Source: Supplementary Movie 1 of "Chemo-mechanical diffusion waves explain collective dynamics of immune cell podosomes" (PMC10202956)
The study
The authors combine a mathematical model with live fluorescence imaging of primary human dendritic cells, grown from blood monocytes, to study podosomes. These are small actin-rich protrusions, usually grouped in clusters; each has an actin core surrounded by an adhesive ring containing integrins and adaptor proteins such as vinculin.

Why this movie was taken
It is part of the basic description of podosomes in a dendritic cell; no drug treatment is mentioned for it. The cell expresses LifeAct-RFP, which labels filamentous actin, and vinculin-GFP, which labels the ring. There are three panels of the same cell: magenta on the left, green in the middle and the two merged on the right. The panels carry no marker names; from the colours, magenta should be LifeAct-RFP and green vinculin-GFP. The printed clock runs from 00:00 to 24:45 (min:sec) over 100 frames, about 15 s apart. Scale bar 5 µm.

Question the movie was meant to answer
How do the actin and vinculin signals at individual podosomes and across the cluster behave over about 25 min, and how do the two signals relate to each other?

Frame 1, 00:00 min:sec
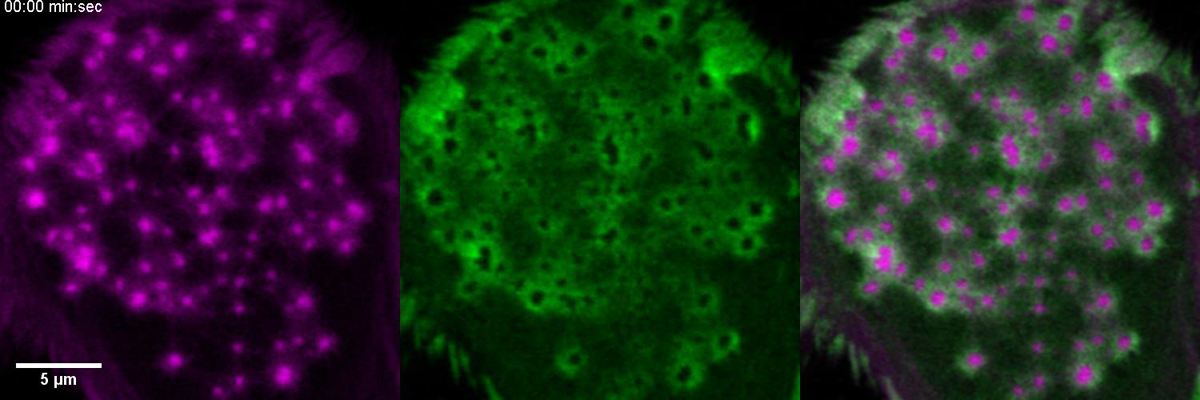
This dendritic cell is gripping and probing the surface beneath it with a well-developed podosome cluster. In dendritic cells, each core is known to hold branched, Arp2/3-built actin encased by linear filaments, and two filament sets radiate from it: ventral ones bound by vinculin, and dorsal ones crosslinked by myosin IIA that link neighbouring podosomes (PMC6858452). The core pushes on the substrate while these filaments pull against the push, and vinculin is recruited to tensed integrin–talin adhesions of the ring. Since the core turns over continuously, its actin content and ring load can fluctuate; the movie asks whether LifeAct and vinculin vary together, and whether neighbours behave alike.

At the start, about a hundred LifeAct-rich cores, each somewhat under a micrometre wide, stud the ventral membrane. Vinculin is excluded from the cores and surrounds them, so most sit in vinculin-poor holes. Intense cores, some crowded into compound clumps, lie among small, faint ones, which could be younger, shrinking or simply weaker. A LifeAct haze around many cores probably reflects the radial network. Vinculin also forms short streaks at the cell edge, resembling focal adhesions, and enriched patches near the margin, possibly protruding or folded lamella. I call the side with the broad vinculin-rich margin the front and the sparse opposite side the rear, only as labels.

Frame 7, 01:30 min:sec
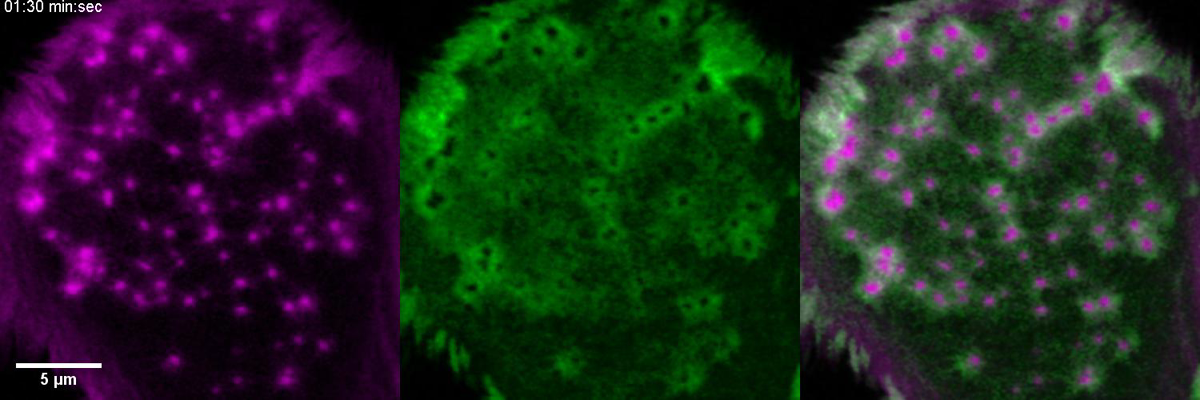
Much of the cluster is weakening together while a few groups strengthen, so podosome activity is changing by neighbourhood. LifeAct falls by more than 15% over roughly 60% of the cluster in 90 s and rises that much over only a tenth. Across the centre and rear, cores shrink and dim step by step, but many keep their positions, which suggests that polymerisation has fallen behind turnover without most podosomes being dismantled. The LifeAct haze around them thins and their vinculin rings blur into a diffuse background, in line with less radial actin and less load on the ring adhesions. Some isolated podosomes lose their clear vinculin-poor hole as the core fades.

Cores by the left margin stay strong or brighten, and from about 00:45 a row of cores emerges leading to the vinculin-rich marginal patch, with rings and vinculin building up around it by 01:30. Brightness in this movie has been matched from frame to frame, so part of the marginal brightening may only mirror losses elsewhere; the new row, with its own rings, is the safer evidence for a local gain. LifeAct and vinculin therefore change broadly together, though which leads is unclear. Mechanical coupling through shared actin cables or local Rho-family signalling could coordinate neighbours; a slight lift of the membrane could add to the dimming.

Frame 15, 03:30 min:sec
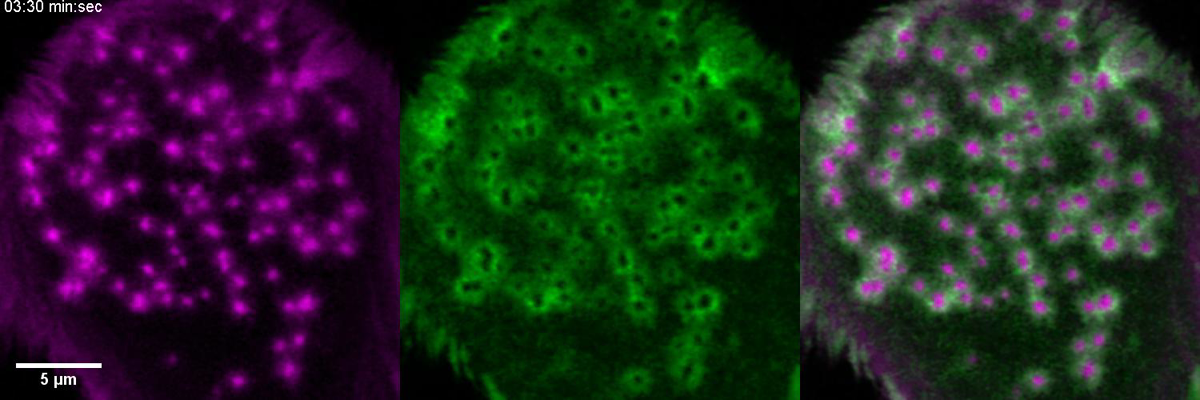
The weakened part of the cluster is rebuilding, so the earlier decline was a reversible dip in podosome activity. Across the centre and right side, many surviving cores brighten in place, with the rise clear by 02:15 and continuing to 03:30. LifeAct haze returns around them, and the diffuse vinculin resolves into rings with dark centres. This fits renewed core polymerisation loading the radial actin and recruiting vinculin to the ring; the two rise together, with no clear lead at 15 s sampling.

The podosomes also reorganise: a few faint cores appear in the gaps, and one bright central core gives way to a small ring of weaker ones, perhaps by splitting.

Elsewhere activity falls. The row leading to the marginal patch loosens into haze by 03:15, the strong left-margin cores and nearby vinculin weaken, and an isolated rear podosome nearly disappears with its vinculin. These opposite changes make a focus shift or membrane lift alone unlikely, and suggest neighbourhoods cycling out of phase over minutes.

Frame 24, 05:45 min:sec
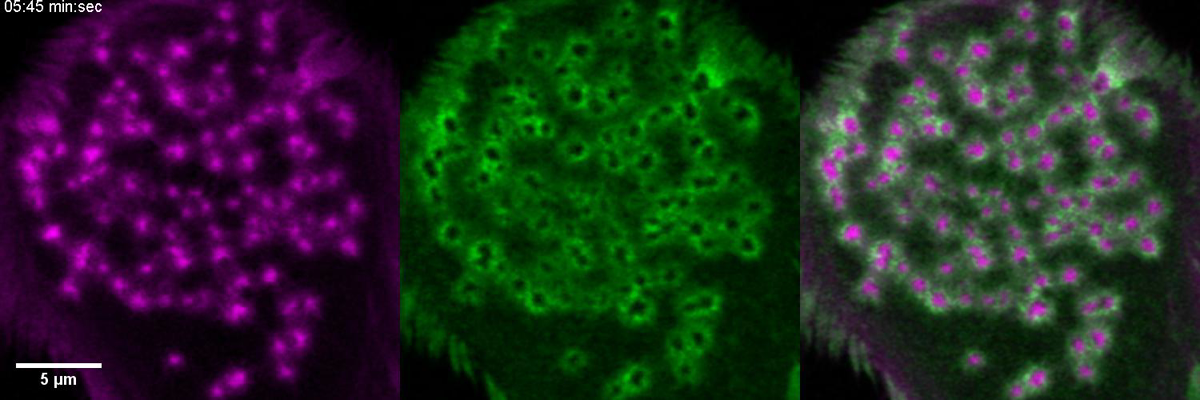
The cluster is still building up after its dip, with single podosomes fluctuating out of phase within that gain: both signals keep rising relative to the rest of the cell, LifeAct by more than 15% over about half of the cluster and falling that much over only about an eighth. The isolated rear podosome that had nearly vanished is back. Its LifeAct core, weakest at about 04:00, strengthens gradually in place, with a faint vinculin ring around it by 05:45. Its recovery suggests that a remnant adhesion or actin scaffold survived the dip, although a new podosome at the same site is possible. Left-margin cores also regain strength with crisp rings, and a row of cores builds up toward the marginal vinculin patch from about 05:00.

Other groups reorganise. On the cluster's right side, several strong cores give way from about 04:15 to many small, crowded ones, probably by splitting plus new nucleation. LifeAct haze and a vinculin meshwork persist between them, so vinculin here seems to follow the surrounding actin network more than core brightness, which fits tension-dependent recruitment. In the left interior, two neighbours peak in turn: one fades by 04:30 while the next strengthens until about 05:00, then dims.

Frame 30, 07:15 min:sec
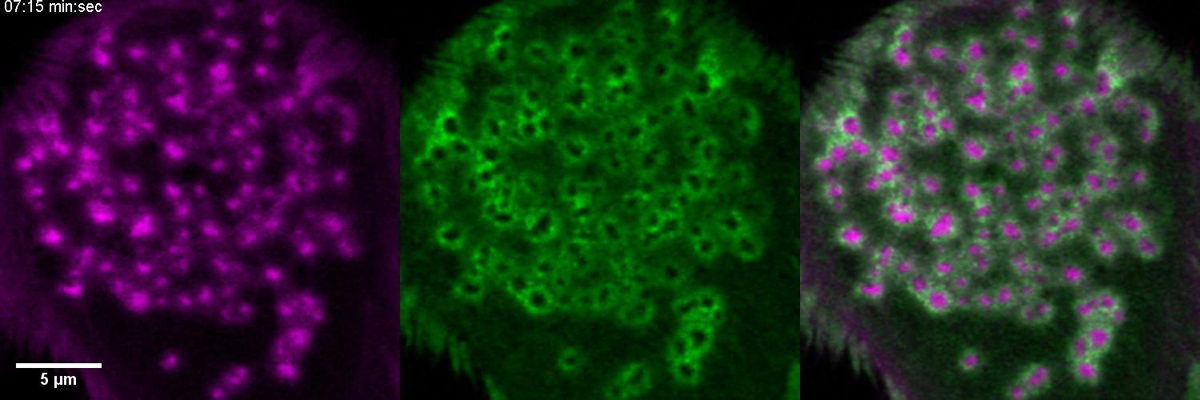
Activity is shifting to new podosomes, with growing and fading neighbours side by side. In the left interior, one core emerges from diffuse LifeAct signal by about 06:15 and is strong by 06:45, while its neighbour enlarges over the same period. Vinculin there sharpens from a diffuse mesh into rings with dark centres, as expected if renewed core growth loads the surrounding adhesions. The separate group at the cluster's rear right also gains LifeAct and vinculin together.

Meanwhile several central cores shrink, and the row toward the marginal patch loosens as vinculin there declines. One rear-edge core strengthens while another weakens, so the switch is local.

Nearer the front, a core beside a faint ring of small ones becomes compact and bright by 07:00, perhaps through fusion or regrowth. Close by, a cluster of distinct cores blurs into haze but keeps strong vinculin. This supports vinculin following the radial network and its tension more than core brightness, although slow vinculin loss could look similar.

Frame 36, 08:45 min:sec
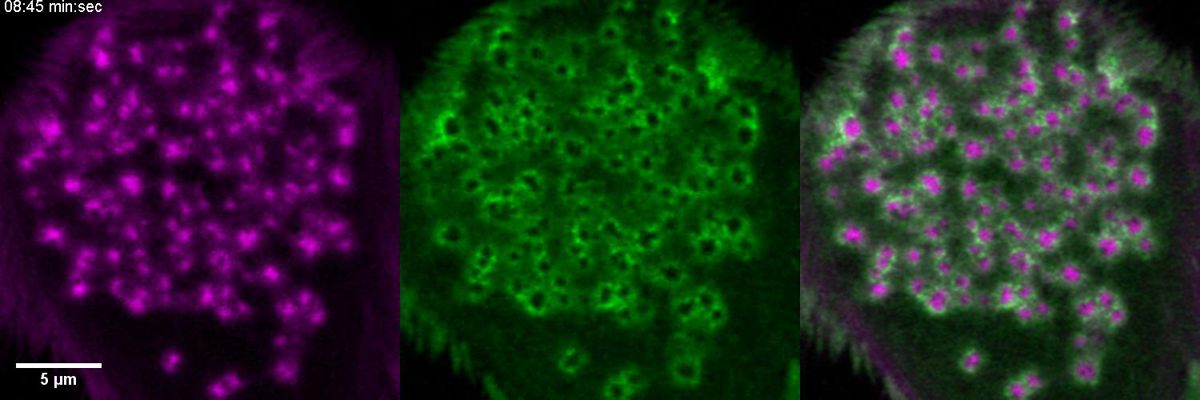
Strong cores are breaking up while neighbours take over, so high-actin states here last only a minute or two. The two left-interior cores that had just strengthened turn granular by about 07:45 and split into small, faint pieces by 08:15. Their crisp vinculin rings give way to a mesh, suggesting that the adhesion network outlasts the compact cores. Just ahead of them, another core grows from about 07:45 and is strong by 08:15, with vinculin around it. Local competition for actin or Arp2/3, or mechanical coupling, could explain this handover, but chance timing could too.

Toward the rear, one core opens into a small LifeAct ring with a hollow centre by 08:30, supporting splitting, or loss of the middle, as a way podosomes reorganise. The compact front core also dims as its rearward neighbour persists.

The rear-right group loses LifeAct and vinculin together, most clearly mid-group, while right-margin podosomes and the isolated rear one gain both. The two signals thus stay coupled at group scale, even where individual cores split.

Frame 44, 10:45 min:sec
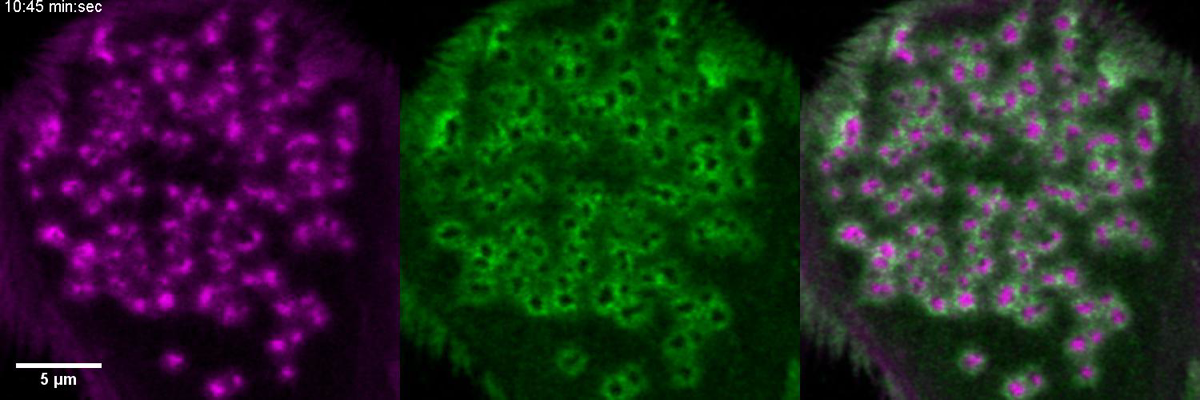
Some strong cores hollow out as they fade, so loss of the middle joins splitting as a way podosomes break up here. In the left centre, a strong core keeps its strength until about 09:30, opens a gap by 09:45 and is reduced to small, faint pieces by 10:45. A second core toward the rear becomes a ring by 09:30, then a crescent that persists. In dendritic cells the branched centre of a core is encased by a separate linear-actin rim (PMC6858452), so the centre could disassemble while the rim survives, possibly aided by uneven actomyosin pull. The earlier hollow ring behind them has already fragmented.

The left interior repeats its cycle: LifeAct and vinculin build up together to about 09:30–10:00, then the cores turn granular and vinculin becomes more diffuse. Meanwhile, a core toward the front strengthens from about 09:45 and holds a clear vinculin ring by 10:45.

The central gap widens as bordering cores fade, and a weak podosome inside it loses its ring and dwindles to a trace of LifeAct by 10:45, so both signals are low there. Right-margin podosomes that had recently gained also weaken, so neighbourhoods remain out of phase.

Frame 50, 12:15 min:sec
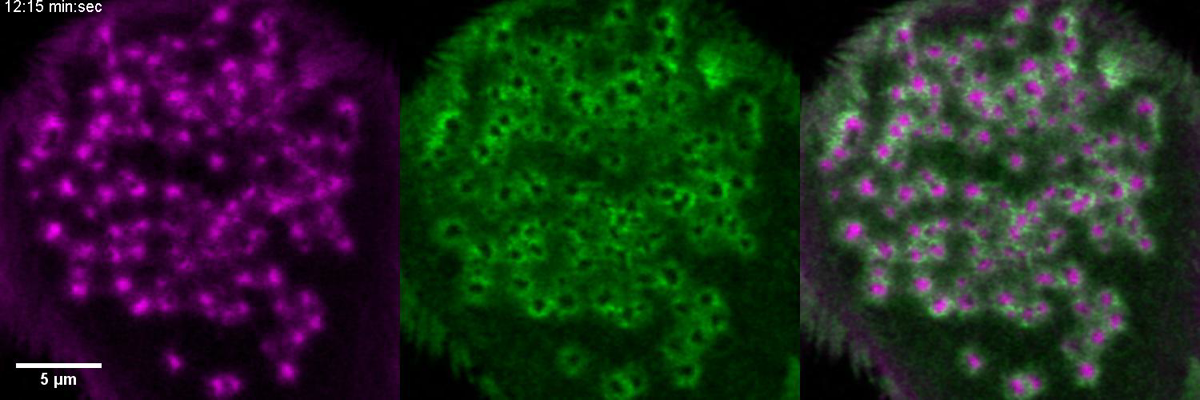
The cell is rebuilding a podosome in the depleted central gap, so low-activity ground can be reoccupied. A trace of LifeAct, at nearly the same site as the weak podosome that faded there, becomes a distinct spot at about 11:15 and strengthens in place to a compact core by 12:15. At 11:45 the core is already compact without a clear ring; by 12:15 a small vinculin ring with a dark centre surrounds it. This order fits actin nucleation first and ring loading some tens of seconds later, though dim vinculin is hard to detect early. Because the site matches its predecessor, revival of a remnant is at least as likely as new assembly.

The granular left interior condenses back into a few strong cores by 12:00–12:15 as its vinculin mesh resolves into rings, another round of the local cycle. The rear-right group similarly regains compact cores and clear rings.

Meanwhile, the strong core bordering the gap fades by about 11:30, and the rear crescent breaks up by 11:45, so its persistence was brief. Around that crescent, cores dissolve into LifeAct haze while a fine vinculin mesh remains. Vinculin there again tracks the connecting network more than compact cores, possibly because that network still carries tension.

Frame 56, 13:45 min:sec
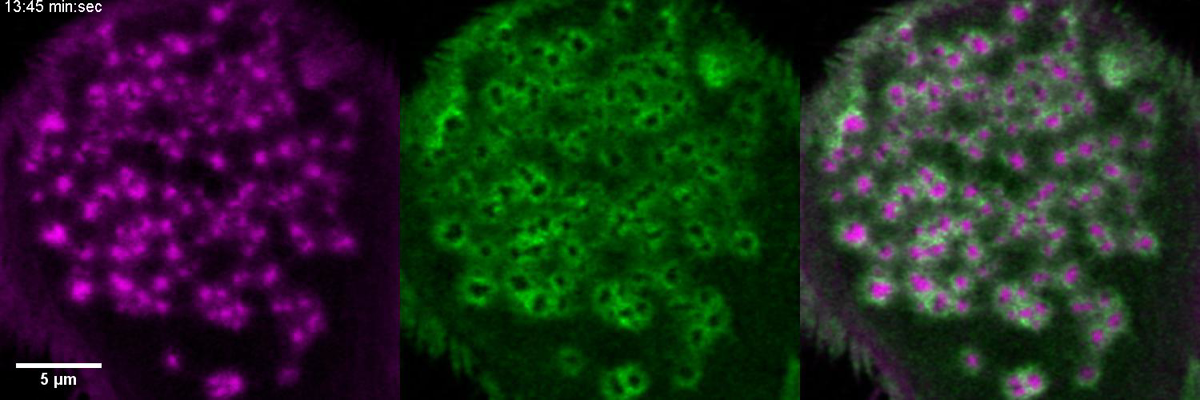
The rebuilt podosome in the central gap is maturing, and actin activity is shifting from the front interior toward the left rear. Its core enlarges in place until about 13:15, then dims slightly; a second core beside it becomes distinct by about 13:00. By 12:45–13:15 it holds a complete vinculin ring around a deep vinculin-poor hole. The ring is dimmer than those in crowded areas, but it stands out as clearly from its own centre, so this sparse podosome does recruit vinculin. The lower level probably reflects the missing mesh and overlapping rings of neighbours rather than a failure to load the ring.

In the crowded left-rear interior, cores and the LifeAct haze between them build up from about 12:45, and vinculin thickens into strong rings and mesh. Rear-edge podosomes also gather into tight groups with strong shared vinculin. This supports recruitment through the connected actin network, although local crowding of adhesions would also raise the signal.

Front-left cores break into small puncta by about 13:00 as their vinculin rings become diffuse. Right-margin podosomes lose both signals, and the isolated rear one dims modestly in LifeAct, so regions still cycle out of phase.

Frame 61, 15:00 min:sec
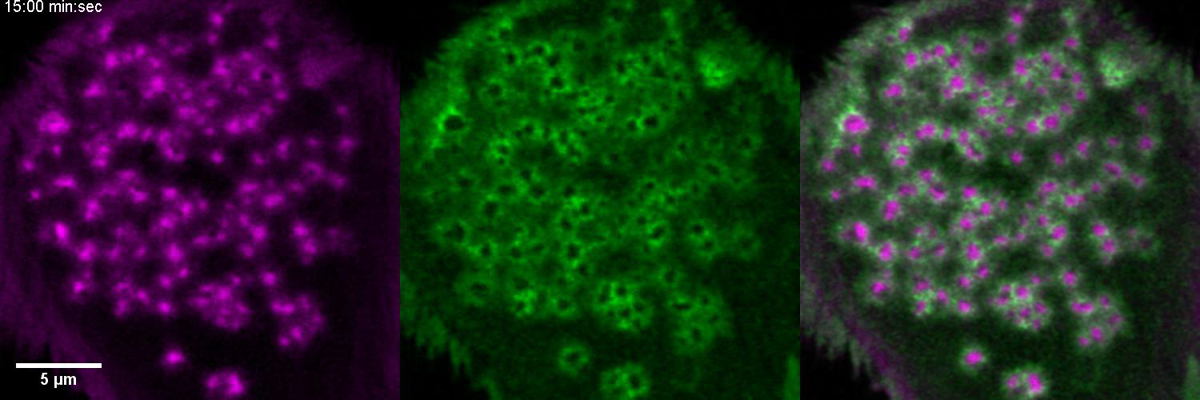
Podosome activity falls in the left-rear interior as it rises in the front interior, so the rearward build-up was another short-lived phase. In the left-rear interior, one crowded group turns granular by about 14:15 and thins to haze by 14:30, while a strong neighbouring group shrinks by 14:45. Vinculin loses its thick rings and mesh there, so its retention after core break-up is limited, perhaps because the radial network finally loses tension.

Beside this fading region, two cores condense from diffuse LifeAct signal from about 14:30 and are distinct by 15:00. In the front interior, haze and small puncta resolve into compact cores, mostly after 14:30, as vinculin sharpens into rings. Local actin reuse or mechanical coupling could link these opposite changes, but nothing in the movie reports a transfer and independent fluctuations would look the same.

The central-gap podosome shrinks in place, its ring dim. Near it, a small group forms a hollow LifeAct crescent. The isolated rear podosome brightens in core and ring together, while a right-margin podosome loses both, so core and ring remain coupled over a minute or so.

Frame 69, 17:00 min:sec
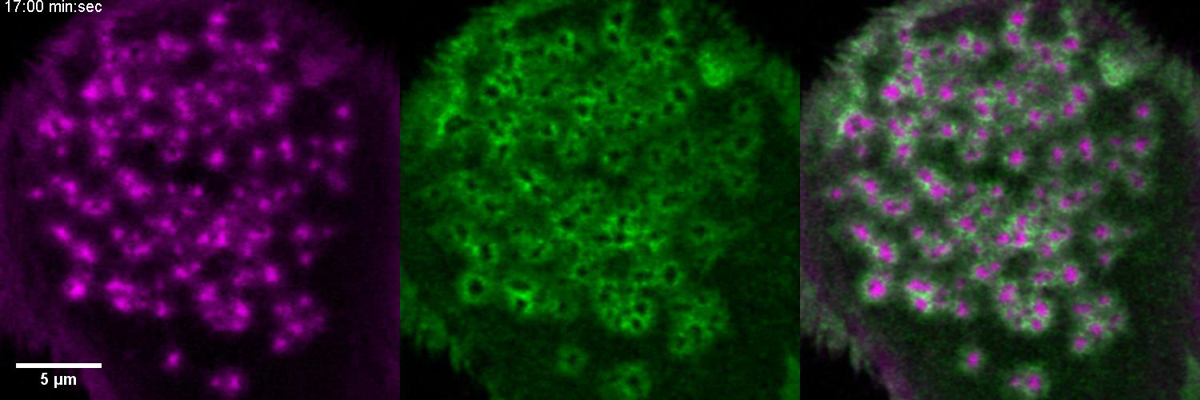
Individual podosomes are being reloaded while crowded groups fragment beside them. The central-gap core, which had been shrinking, regrows in place and is strong by about 16:15–17:00, so its decline was a dip rather than dismantling. Its ring brightens with it but stays dimmer than those in crowded areas. Along the gap's left-rear border, two neighbouring cores strengthen into one elongated, nearly continuous core by 16:15–16:45, and vinculin concentrates around it. Two left-rear cores likewise gain LifeAct and crisp, thick rings, fitting renewed core growth loading the adhesions.

On the gap's right-rear border, LifeAct and vinculin rise together by about 15:45, then decline there while a group further rearward stays active with a dense vinculin mesh. Spread through shared actin cables is possible, but independent cycles could look similar.

The large left-margin core hollows from about 15:45 and its crisp ring blurs, again suggesting loss of the middle. Front-interior cores break into puncta and a front-left group strengthens. The right-rear edge of the cluster is being dismantled rather than cycling: its podosomes vanish one by one and little of either signal is left by 17:00. The two-core group nearest the cell's rear shrinks, and the isolated rear podosome dims in both signals by about a quarter to a third from its 15:15 peak but persists.

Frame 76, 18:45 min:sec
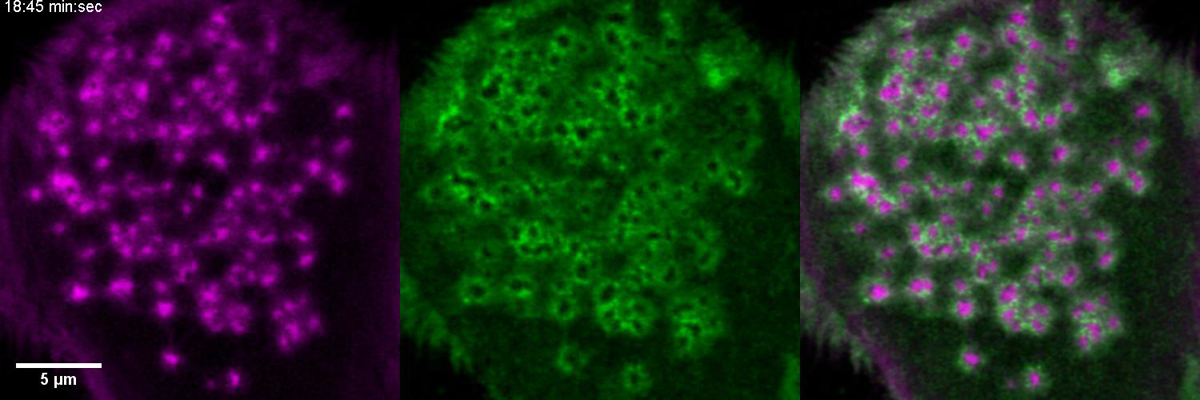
Some podosomes break up within about a minute while others close by rebuild. The elongated core on the gap's left-rear border is still strong at 17:15, turns granular by 17:30 and is reduced to faint puncta by 18:00, while its concentrated vinculin spreads and weakens. Just to its left, cores build up into a tight row by 18:15–18:45, and vinculin sharpens into strong rings around them. Shared actin or transferred cable tension could link the two, but independent cycles would look similar.

In the left-front interior, cores and crisp vinculin rings peak together around 18:00–18:15, and one core is already granular by 18:45. Just behind the growing row, two left-rear cores lose both signals by about 18:00, whereas the pair at the cluster's rear-left corner keeps strong cores, one of them with a thinning ring. A neighbouring interior group regains cores in a shared vinculin mesh.

The central-gap core persists, slightly dimmer and elongated, so this sparsely surrounded podosome seems to fluctuate less than crowded ones. Right-margin podosomes nearest the gap regain both signals, but the right-rear edge is bare by 17:30 and stays so.

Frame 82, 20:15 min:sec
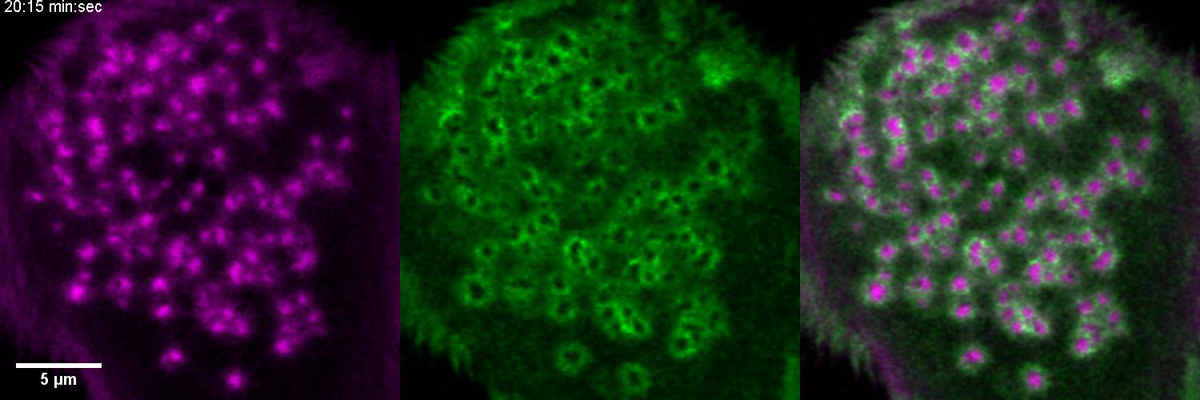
The podosomes are consolidating in some neighbourhoods as others disperse, with high-actin phases again lasting one to two minutes. Left of the central gap, the tight row keeps strong cores until about 19:30, then thins through 19:45–20:15 as its thick vinculin rings blur, both signals falling together. Just ahead, two cores strengthen in place, one by 19:30 and its rearward neighbour by 19:45, with vinculin concentrating around them. Between this pair and another growing core in the front interior, older cores dissolve into LifeAct haze, fitting break-up beside regrowth.

Behind the gap toward the right, small crowded puncta resolve into compact cores and the vinculin mesh into distinct rings, most clearly by 20:15. This could reflect renewed core growth loading individual rings, although the haze may simply be condensing. The two isolated rear podosomes gain clearer rings, while right-margin cores weaken.

The central-gap core holds until about 19:30, then dims by 20:00–20:15, so it cycles too, if perhaps more slowly than crowded podosomes.

